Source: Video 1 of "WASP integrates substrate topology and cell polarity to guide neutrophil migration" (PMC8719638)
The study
The authors use HL-60 cells, a human neutrophil-like line differentiated with DMSO, to ask where WASP, a blood-lineage protein that promotes branched actin assembly through the Arp2/3 complex, is located in moving cells and what it contributes to migration.

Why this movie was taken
It is part of the basic description of WASP in otherwise unperturbed cells. Earlier work used overexpressed WASP, which can mislocalise, so here WASP is tagged at its own gene by CRISPR knock-in with split mNeonGreen2. Cells migrate under a layer of agarose on glass, with no beads, patterns or drug. TIRF microscopy shows only fluorescence at or very near the ventral surface, facing the coverslip. Single channel, single panel, inverted grey scale: darker means more WASP signal. The printed clock (min:s) runs from 00:00 to 03:00 over 61 frames, about 3 s apart. Scale bar 5 µm.

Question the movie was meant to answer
How is endogenous WASP distributed over the ventral surface of a migrating cell, and how does that distribution behave over time?

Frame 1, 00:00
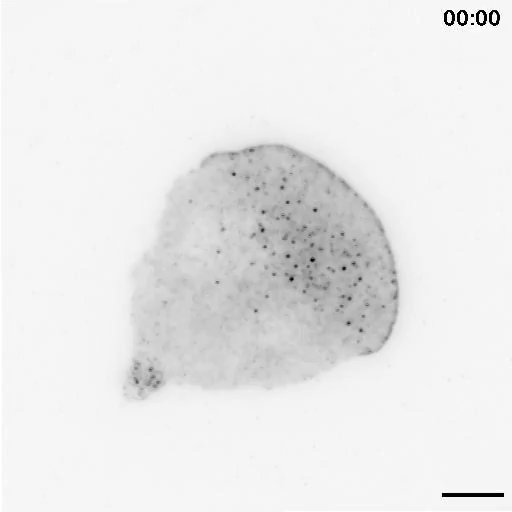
A differentiated HL-60 cell crawls like a neutrophil: actin polymerises at the front and pushes out a thin lamellipod, while myosin-driven contraction pulls in the rear, which ends in a narrow tail, the uropod. Branched actin comes from the Arp2/3 complex, which needs an activator. WASP is one, opened from its autoinhibited state by Cdc42-GTP and PIP2 at the membrane; WAVE, which acts downstream of Rac, is another, and HL-60 cells on an adhesive surface need it to polarise and build a proper front [PMC6805013]. Because WASP is tagged at its own gene, the signal reports near-native levels, and the movie asks where it gathers on the ventral membrane and how long it stays there.

The cell is already polarised, about 20 µm across, with a broad, smoothly curved front and a knob-like uropod opposite. WASP occupies three places: a thin, uneven line along the leading edge, many discrete puncta concentrated in the front half, and a small cluster in the uropod. Between them, the middle and rear of the ventral surface hold mostly diffuse, weak signal with few puncta. The puncta vary in intensity, so they probably carry different amounts of WASP, perhaps at different stages of assembly. They could be endocytic sites, membrane invaginations or podosome-like actin foci; one frame cannot separate these, nor show their lifetimes or the cell's direction.

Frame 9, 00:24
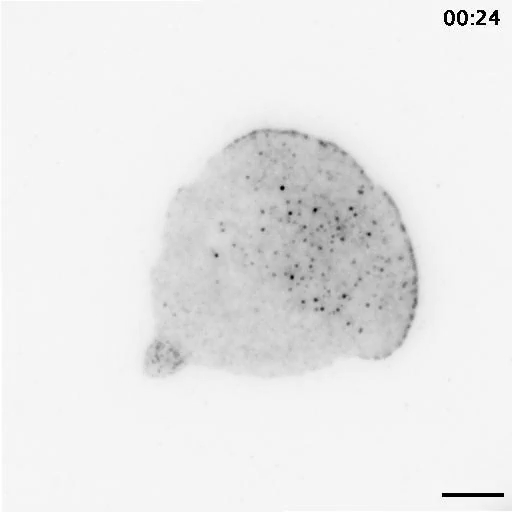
The cell is advancing along its uropod-to-front axis, with actin-driven protrusion and rear retraction keeping pace: both ends have moved about 2 µm in 24 s, roughly 5 µm/min. The front is not uniform. From about 15 s a shallow notch separates two lobes, probably because protrusion lagged there. WASP along the lobes has become stronger and more beaded, but its line is interrupted in the notch, so edge WASP and protrusion are low together at this place; one place cannot tell which depends on the other.

WASP puncta do not travel with the cell. Individual ones hold the same spot over the glass while the edge moves away, so they are probably anchored to substrate-coupled membrane or cortex. Their lifetimes vary: a few last the whole interval, one faint spot intensifies abruptly near 15 s, and another flares then fades within about 9 s. This favours local assembly and disassembly over drifting vesicles, though not one structure over another. New puncta ahead of older ones keep the zone in the front half. The uropod cluster, by contrast, is carried forward with the rear.

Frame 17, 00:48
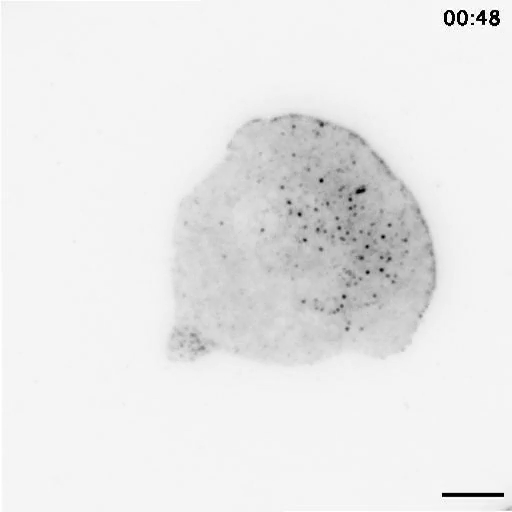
The cell keeps moving along the same axis, and its front becomes one smooth arc as the lagging stretch at the notch catches up, advancing a little under 2 µm. WASP had been missing from the notch; its line re-forms across it between about 00:27 and 00:36, while the notch is still present, so recruitment here may precede the catch-up. The uropod follows by about 2.3 µm, still carrying its WASP cluster. Elsewhere the WASP line becomes thinner and less beaded. It is lost most completely on the lobe to the cell's right, whose outer corner stops advancing and starts to draw in. Edge WASP may therefore track local protrusion, though this is only a correlation.

Behind the former notch, a faint pair of puncta intensifies by about 33 s and becomes a short bar that stays fixed over the glass as the edge leaves it behind. WASP is probably accumulating on an elongated membrane structure there, or on merging neighbours.

The punctate zone advances by turnover: several strong puncta at its rear disappear while new ones appear further forward. Some sites persist throughout with fluctuating intensity, suggesting WASP exchange at stable sites, although slight membrane movement in depth could also make them flicker in TIRF.

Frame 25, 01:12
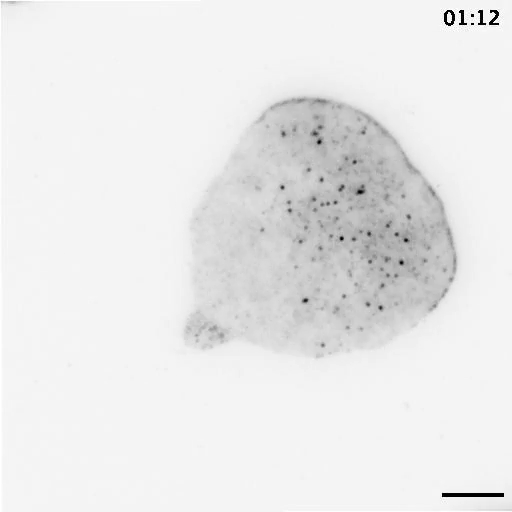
The cell keeps crawling at a similar or slightly slower pace, its front lobes and uropod each moving about 1.5–2 µm. Protrusion becomes uneven again: from about 01:00 a shallow notch reappears between two lobes, while the flank on the cell's right draws inward, narrowing the front. Local differences in actin assembly, membrane tension or adhesion could cause this. WASP forms a stronger, more continuous line along both lobes but is nearly absent from the withdrawing flank. Yet it also lines the notch, so edge WASP alone does not set protrusion speed.

Several puncta assemble in the newly advanced left lobe, just behind the edge, while a curved row near the right flank dissolves by about 00:57. Lifetimes still differ: one site near the front stays strong for only about 6 s, whereas the bar remains fixed, dims by 01:03–01:09, then partly recovers. That suggests repeated WASP recruitment to a lasting structure, although depth changes remain possible.

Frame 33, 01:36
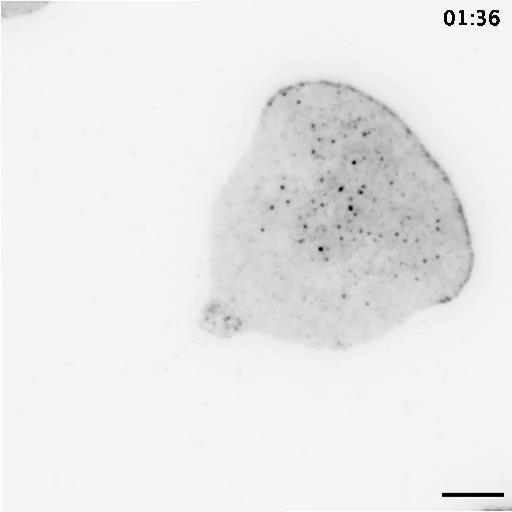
The cell keeps crawling at about 4 µm/min, front and uropod each advancing roughly 1.5 µm. The notch flattens as protrusion there catches up, leaving one smooth front by 01:36. WASP had lined the notch while it lagged, thins there at about 01:18–01:24, then strengthens again from about 01:27 as it fills. Its presence may mark membrane able to protrude rather than set momentary speed, but the line is not constant. The flanks now pull inward behind both ends of the front, probably through contraction, and WASP stops abruptly at these corners, with spots concentrated there. Edge WASP thus delimits the protruding front.

Puncta in the trailing part of the zone are lost: a strong, isolated one near mid-cell holds until about 01:21, then fades, while right-lobe sites weaken by 01:33. Others build in place toward the cell's centre, one strengthening by 01:21 and persisting to 01:36, another brightening between 01:27 and 01:33. The bar dims and leaves two small spots at the same site, which favours merged neighbouring sites over one elongated structure.

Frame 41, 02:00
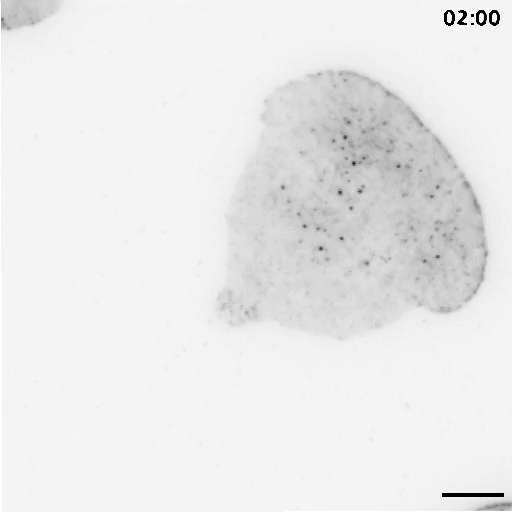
The cell keeps crawling at about 3–4 µm/min, but its front becomes asymmetric. The central edge advances about 1 µm under a WASP line that is nearly continuous by 02:00, and the right lobe bulges outward, still lined by WASP. The outer left front stalls from about 01:48 and kinks; its WASP line fades from about 01:45 and is gone by 01:57, with few puncta left behind it. This strengthens the link between edge WASP and protrusion, but loss and stalling are too close in time to tell which leads. Protrusion is probably being redistributed along the front. The uropod, moving about 1.6 µm, carries its cluster forward.

Puncta show two behaviours. One behind the left front flares at 01:39 and is gone by 01:45. Others stay fixed over the glass throughout. One of these occupies the former bar's position, now near the cell's centre: it weakens slightly around 01:45–01:48 and is brighter again by 01:51. The site has thus outlasted the bar, which fits repeated recruitment to a lasting structure, though membrane depth could contribute. New puncta gather behind the central front, and many faint ones in the right lobe.

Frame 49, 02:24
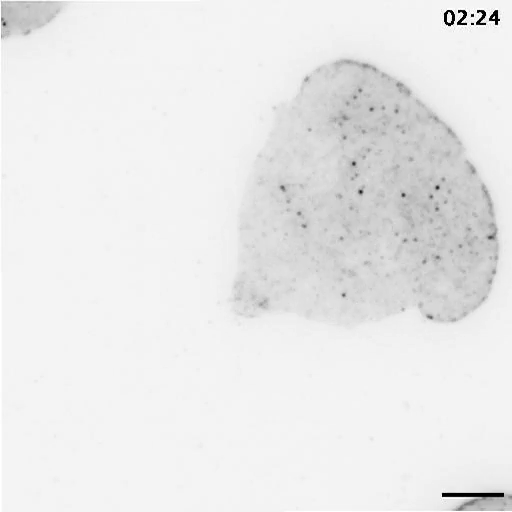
The cell abandons the left front that had already lost its WASP. From about 02:03 that shoulder draws in, probably under contraction, by well over 1 µm by 02:24, and the protruding front narrows until its left limit again sits at a WASP spot. Edge WASP faded as the shoulder stalled and was gone only seconds before the withdrawal began, so its loss does not clearly lead. Elsewhere the front advances about 1 µm and the uropod about 1.3 µm, roughly 3 µm/min. From about 02:12 a small notch appears beside the right lobe, and by 02:24 the WASP line is broken there.

New puncta assemble behind the advancing apex, while a strong one near mid-cell is lost by 02:09. Three fixed sites flare out of step: one near the left flank peaks around 02:12–02:15, one in the right lobe peaks then too and fades, and the central one at the former bar dims by 02:09 and returns strongly by 02:21. Such independent timing favours local WASP recruitment over a shared shift in membrane depth. Far back, one punctum brightens for a few seconds around 02:24. It lies where a punctum was strong while this spot was still under the front half, so WASP returns briefly to an old site here rather than starting a new one in the rear.

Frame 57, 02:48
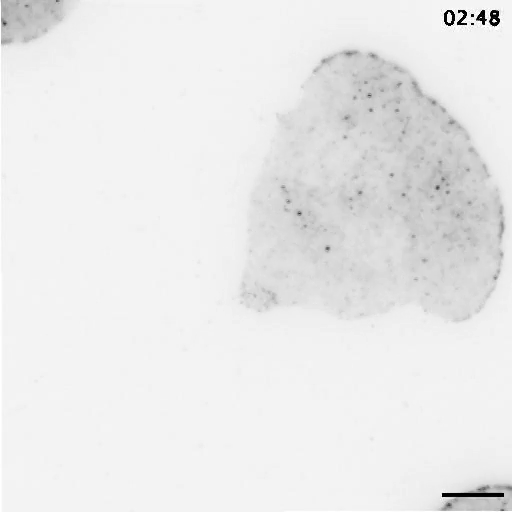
The cell still crawls, but more slowly, with apex and uropod each gaining about 0.8 µm (roughly 2 µm/min). Its left boundary keeps retreating: the left shoulder and flank draw in, and the WASP line now begins closer to the apex. The right lobe's outer edge almost stops although WASP still lines it. The notch beside the right lobe fills by about 02:39 while its WASP line is still broken. A shallow notch between the apex and central front, visible from about 02:27, starts with a gap in the line, is lined again from about 02:33, and persists at 02:48. Protrusion can therefore proceed across a gap in edge WASP and stall beneath a WASP line, which argues against edge WASP alone setting local speed.

Fixed puncta continue on separate schedules. One behind the apex flares at 02:27 and weakens by 02:33; a right-lobe site dims at 02:27 and recovers by 02:39; two strong central sites last to 02:39, then fade. These opposing changes support local recruitment and loss, perhaps at lasting membrane sites. New puncta assemble behind the advanced apex. The far-rear punctum has faded by 02:30, but another builds behind mid-cell from about 02:42 and is strong by 02:48, so the front bias remains a tendency.

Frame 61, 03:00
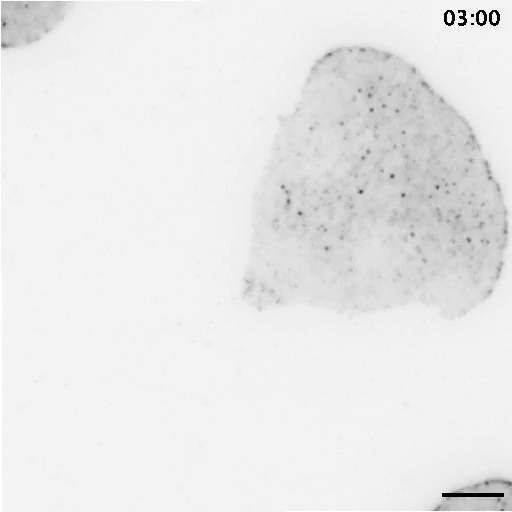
The cell keeps crawling at roughly 2–3 µm/min, and protrusion is most active where it had lagged. The WASP-lined notch between the apex and central front advances about 0.6 µm and becomes shallower without quite closing by 03:00, while the apex gains only about 0.3 µm. As in the first notch, WASP returned to the line before the membrane caught up, so it may mark edge competent to protrude, although the notch beside the right lobe filled without it. The right lobe's outer corner now draws in slightly. The uropod moves forward about 0.4 µm with its WASP cluster.

Fixed puncta remain out of step. The one behind mid-cell peaks around 02:51 and fades by 03:00. A site near the cell's centre strengthens by 02:54 and holds, while the strong right-lobe site weakens only at the end. Changes lasting one frame are too brief to interpret.

Over three minutes, WASP has kept a front-biased pattern through a shifting edge line and short-lived or recurrent substrate-fixed puncta. What membrane or actin structures the puncta mark, and whether WASP drives protrusion, cannot be settled with WASP alone.

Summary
The HL-60 cell crawls by actin-driven protrusion at the front and, probably, myosin-driven contraction at the rear. WASP, one activator of Arp2/3-branched actin, gathers in an edge line, front-biased ventral puncta and a uropod cluster. The uropod travels about 12 µm in three minutes, and the cell slows steadily from about 5 µm/min at the start to little over 2 µm/min at the end.

Protrusion is repeatedly redistributed. Notches form and fill at 00:15–00:48, 01:00–01:30 and 02:12–02:39, and one from 02:27 is still filling at 03:00. Edge WASP does not behave the same in all of them. The left shoulder loses edge WASP between 01:45 and 01:57 as it stalls, and withdraws from about 02:03.

Puncta stay fixed over the glass, so the cell moves past them. Some last seconds, many tens of seconds, and a few sites are occupied for nearly the whole movie with fluctuating intensity. Almost all puncta first appear in the front half and are lost further back, which keeps the zone forward. By 03:00 it is looser: about four fifths of puncta lie in the front half, against almost all at the start. The cell-wide signal falls by about a third, so fewer strong puncta late could reflect photobleaching as well as reduced recruitment.

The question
The movie answers this clearly for this cell. Endogenous WASP forms a thin, uneven leading-edge line and discrete puncta concentrated in the front half, with weak diffuse signal behind and a uropod cluster (00:00, 00:48). The edge line follows the changing front and stops at its corners at 01:36. Puncta appear, fade or recur on independent schedules at fixed positions (compare 00:48, 01:36 and 02:24), and the front bias weakens by 03:00. Two partly visible neighbours also show puncta and edge signal, but generality is only partly supported. The movie does not identify the puncta's structures or WASP's contribution to migration.

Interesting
1. One WASP site holds a detectable punctum in every frame while the cell's advance shifts it from the front to the rear third; the former bar's site lasts almost as long. Sites further ahead show no signal until the cell covers them, so they are not fluorescent debris. Lasting adhesions or membrane indentations over tiny substrate irregularities could recruit WASP. Clathrin structures are unlikely: in a companion movie of another cell, WASP puncta lie near clathrin little more often than random positions do. In another companion movie, puncta flow rearward when EDTA blocks integrin engagement, so adhesion probably holds them in place. Fixed position is certain; cause is a guess. Image adhesion and membrane markers, then present defined nanoscale features.

2. Edge WASP and protrusion are linked but separable. On the left shoulder WASP fades as the edge stalls and is gone only about 6 s before withdrawal starts. The first and last notches are bare of WASP when young and are lined again before they fill, which fits a mark of protrusion-competent membrane; the notch beside the right lobe fills with its line still broken, and the right lobe later stalls although lined. Other work in HL-60 cells finds overexpressed WASP moving with the WAVE complex at the front [PMC5461030], so WAVE may act where WASP is missing. Confidence is moderate in the timing, low in causation. Image WASP with WAVE and actin across many cells, and recruit or remove WASP locally.

3. The uropod's WASP cluster travels with the rear, unlike the fixed front puncta, and becomes weaker and looser by 03:00. It may mark folded or internalising membrane. Confidence in co-movement is high, in meaning low. Test with membrane and endocytic markers, plus myosin inhibition.

